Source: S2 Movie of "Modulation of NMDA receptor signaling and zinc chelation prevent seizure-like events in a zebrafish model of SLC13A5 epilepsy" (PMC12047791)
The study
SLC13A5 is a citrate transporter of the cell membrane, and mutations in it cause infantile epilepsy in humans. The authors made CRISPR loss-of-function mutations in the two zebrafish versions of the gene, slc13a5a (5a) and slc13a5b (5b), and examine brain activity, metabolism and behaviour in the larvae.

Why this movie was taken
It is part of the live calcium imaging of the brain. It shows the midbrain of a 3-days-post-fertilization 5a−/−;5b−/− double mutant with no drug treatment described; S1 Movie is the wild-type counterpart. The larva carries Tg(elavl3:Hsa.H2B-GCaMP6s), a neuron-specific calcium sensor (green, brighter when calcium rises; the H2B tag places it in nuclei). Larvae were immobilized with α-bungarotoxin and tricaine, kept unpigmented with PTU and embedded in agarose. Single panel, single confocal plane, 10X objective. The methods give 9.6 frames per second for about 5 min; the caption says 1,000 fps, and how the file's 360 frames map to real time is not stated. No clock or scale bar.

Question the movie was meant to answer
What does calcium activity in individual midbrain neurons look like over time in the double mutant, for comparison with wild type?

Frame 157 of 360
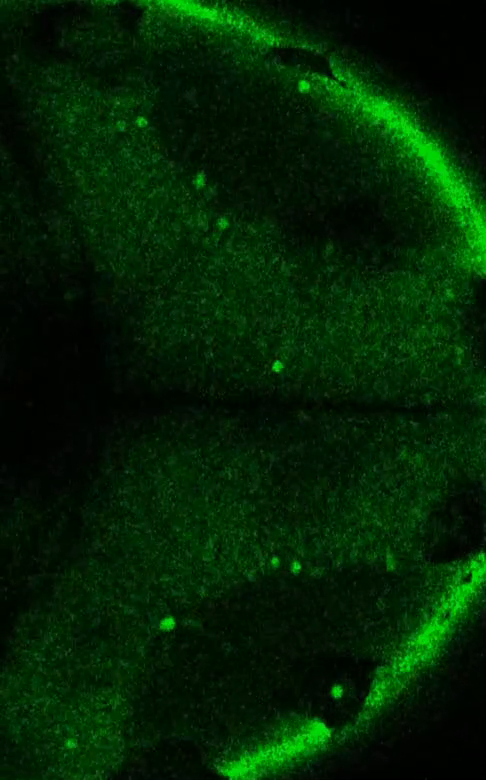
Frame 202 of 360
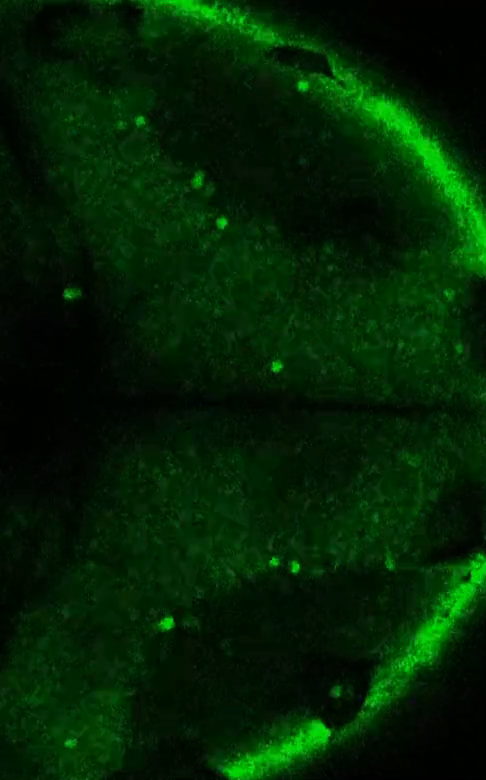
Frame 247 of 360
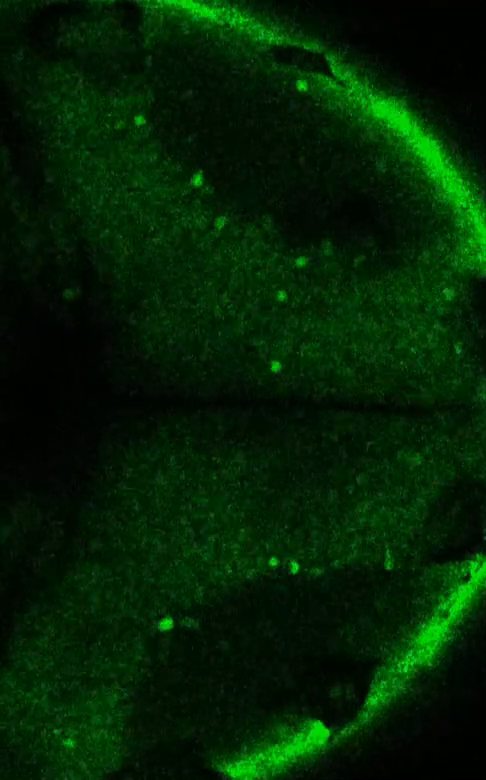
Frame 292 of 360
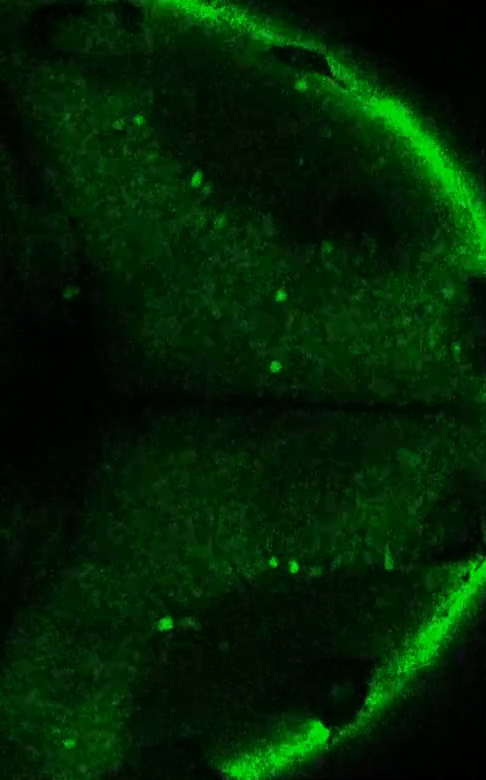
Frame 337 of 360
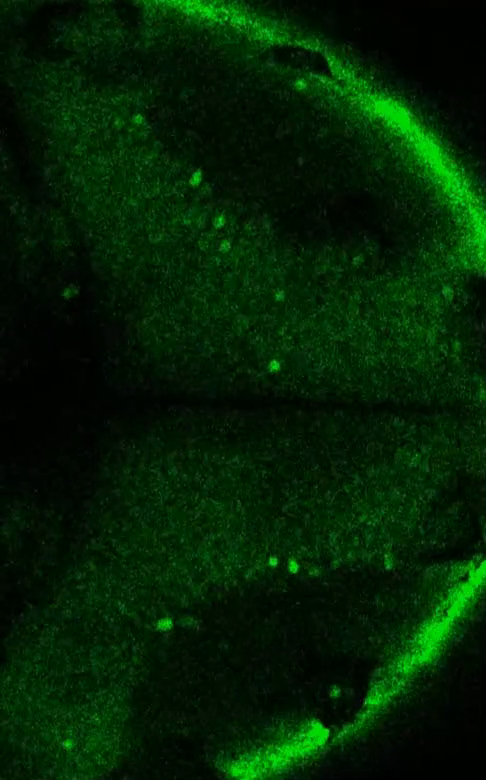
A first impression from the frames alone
Two neurons switch on almost together, the deeper one slightly first, then follow separate courses. Seen: the deeper cell is faintly visible at 226, and both stand out at 236, the border cell more strongly. The border cell fades by 257, returns at 267 and is nearly gone by 288, while the deeper cell stays bright through 298. Inference: a shared input or a connection from the deeper to the border cell could align the onsets, with separate firing afterwards. This is the clearest near-coincident event in a mostly asynchronous movie and might be a minimal unit of abnormal recruitment, but coincidence remains possible.

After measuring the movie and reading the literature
Two nearby neurons brighten together once, then diverge
In one mutant fish, a single pair of nearby midbrain neurons lit up within about two seconds of each other once and then followed separate courses, which happens about as often as chance predicts and cannot show that one drives the other.

The tests that would show a link between these cells could not be run (photostimulation, original-rate recordings), and the one that could, comparison with shuffled timing, gave no significant excess. What remains is one joint onset, in one pair, in one larva.

The pair is real. In the upper tectal half a nucleus at the edge of the neuropil and another about 38 pixels deeper stay dark for some 225 frames, then both brighten within a few frames. The field does not brighten, the tissue barely moves and no frames repeat, so this is calcium activity rather than a picture fault.

The order of onset is weaker than stated. The deeper cell leaves baseline at frame 225 and the border cell at 227, but half-rise times differ by only about 0.2 frame, and compression alternates sharp and smoothed frames. The later history needs correcting: the deeper cell almost goes out by 242 and returns abruptly at 246 while the border cell keeps fading; the border cell returns at 258-261 while the deeper one only drifts up. Their later levels run opposite (-0.56), although their frame-to-frame changes agree weakly (+0.25).

The missing clock can be inferred. Fig 6C's mutant trace matches another neuron of this movie (r = 0.96) if the file spans about 313 s, or 0.87 s per frame. With a slow nuclear sensor, that cannot show which cell drives which.

Across this movie, shuffled timing gives as many coincident pairs as seen. This is the only close pair, with 0.10-0.19 expected (p 0.09-0.17). Pooling the strongest events of five midbrain movies gives p of 0.085-0.71. Against chance, a high amplitude cutoff gives p = 0.018 in this movie, and totals are mostly slightly above expectation; but the pair was chosen because it stood out. In the other four movies, 0 of 4 have an equally strong close pair, from few events.

The best reading is accidental near-coincidence of two sporadically active neurons, with a brief shared input as main rival. Cause, connection and any effect of the mutation are untested. The paper reports more calcium events in mutants and plots similar long, multi-peaked traces. Compact co-active tectal groups are known in normal larvae and under convulsant drugs, the nearest result being PMC6424556. I found no timing analysis between neurons in the paper; one pair cannot fill that gap. A useful test would compare local coincidence with shuffled timing in all original recordings, mutant and wild type.

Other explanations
Shared input or a small local co-active group, then independent activity (about 25%; untested). For: long silence, proximity, nearly equal half-rise, the strong-event counts above, weak positive frame-to-frame correlation (+0.25; could be partly common noise). Against: one instance, no other cell recruited nearby in the 229-235 difference map (next-largest distant change is about 19 against 150 and 55), no significant pooled excess.
Direct drive from deeper to border cell (about 4%; untested, needs photostimulation). For: earlier foot and pre-rise. Against: about 0.87 s per frame with a slow nuclear sensor; deeper cell's second rise evokes no rise in the border cell.
Mutation-caused seizure recruitment (about 3%; untested). Against: no spread, flat field mean; WT movie had 7 detected events, only 3 above 20, so it cannot serve as control.
Artefact of focus, bleed-through, codec or frame repeats (about 3%). Against: separate fixed nuclei with different time courses and steady field. Codec blending can still shift onsets by a frame or two.

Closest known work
PMC6424556 (opened), nearest: shuffle-tested ensembles of co-active tectal neurons in larval zebrafish, more frequent under PTZ and 4-AP, rare in controls. Same: co-active tectal cell-body-layer neurons in a hyperexcitable state. Differs: drug models, 0.5 s window, tested ensembles. Left as new: only the slc13a5 mutant, and with one pair at chance level nothing established.
PMC6021757 (opened; review): compact spontaneous tectal assemblies with correlations above null in larvae without disease; event properties and correlations change between 2.5 and 3 dpf.
PMC4151134 (opened): sister tectal neurons in Xenopus share receptive-field positions; lineage was not examined here.
PMC8075578 (abstract only): tectal assemblies from 4 to 15 dpf.
PMC12047791 (source, opened).

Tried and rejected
Drift, global flash, duplicate frames and bleaching as causes: rejected. Excess synchrony in this movie and pooled local excess over five movies: none significant. Robust lead of the deeper cell: only at the foot. Either cell as a published Fig 6C/S11 trace: rejected; another cell fits Fig 6C. File as 360 consecutive 9.6 fps frames: disfavoured by that match. WT as negative control: too few events and a dimmer movie. The event finder did recover this pair, so it can find a visible case. Not runnable: photostimulation, original 9.6 fps data, further larvae at raw quality.

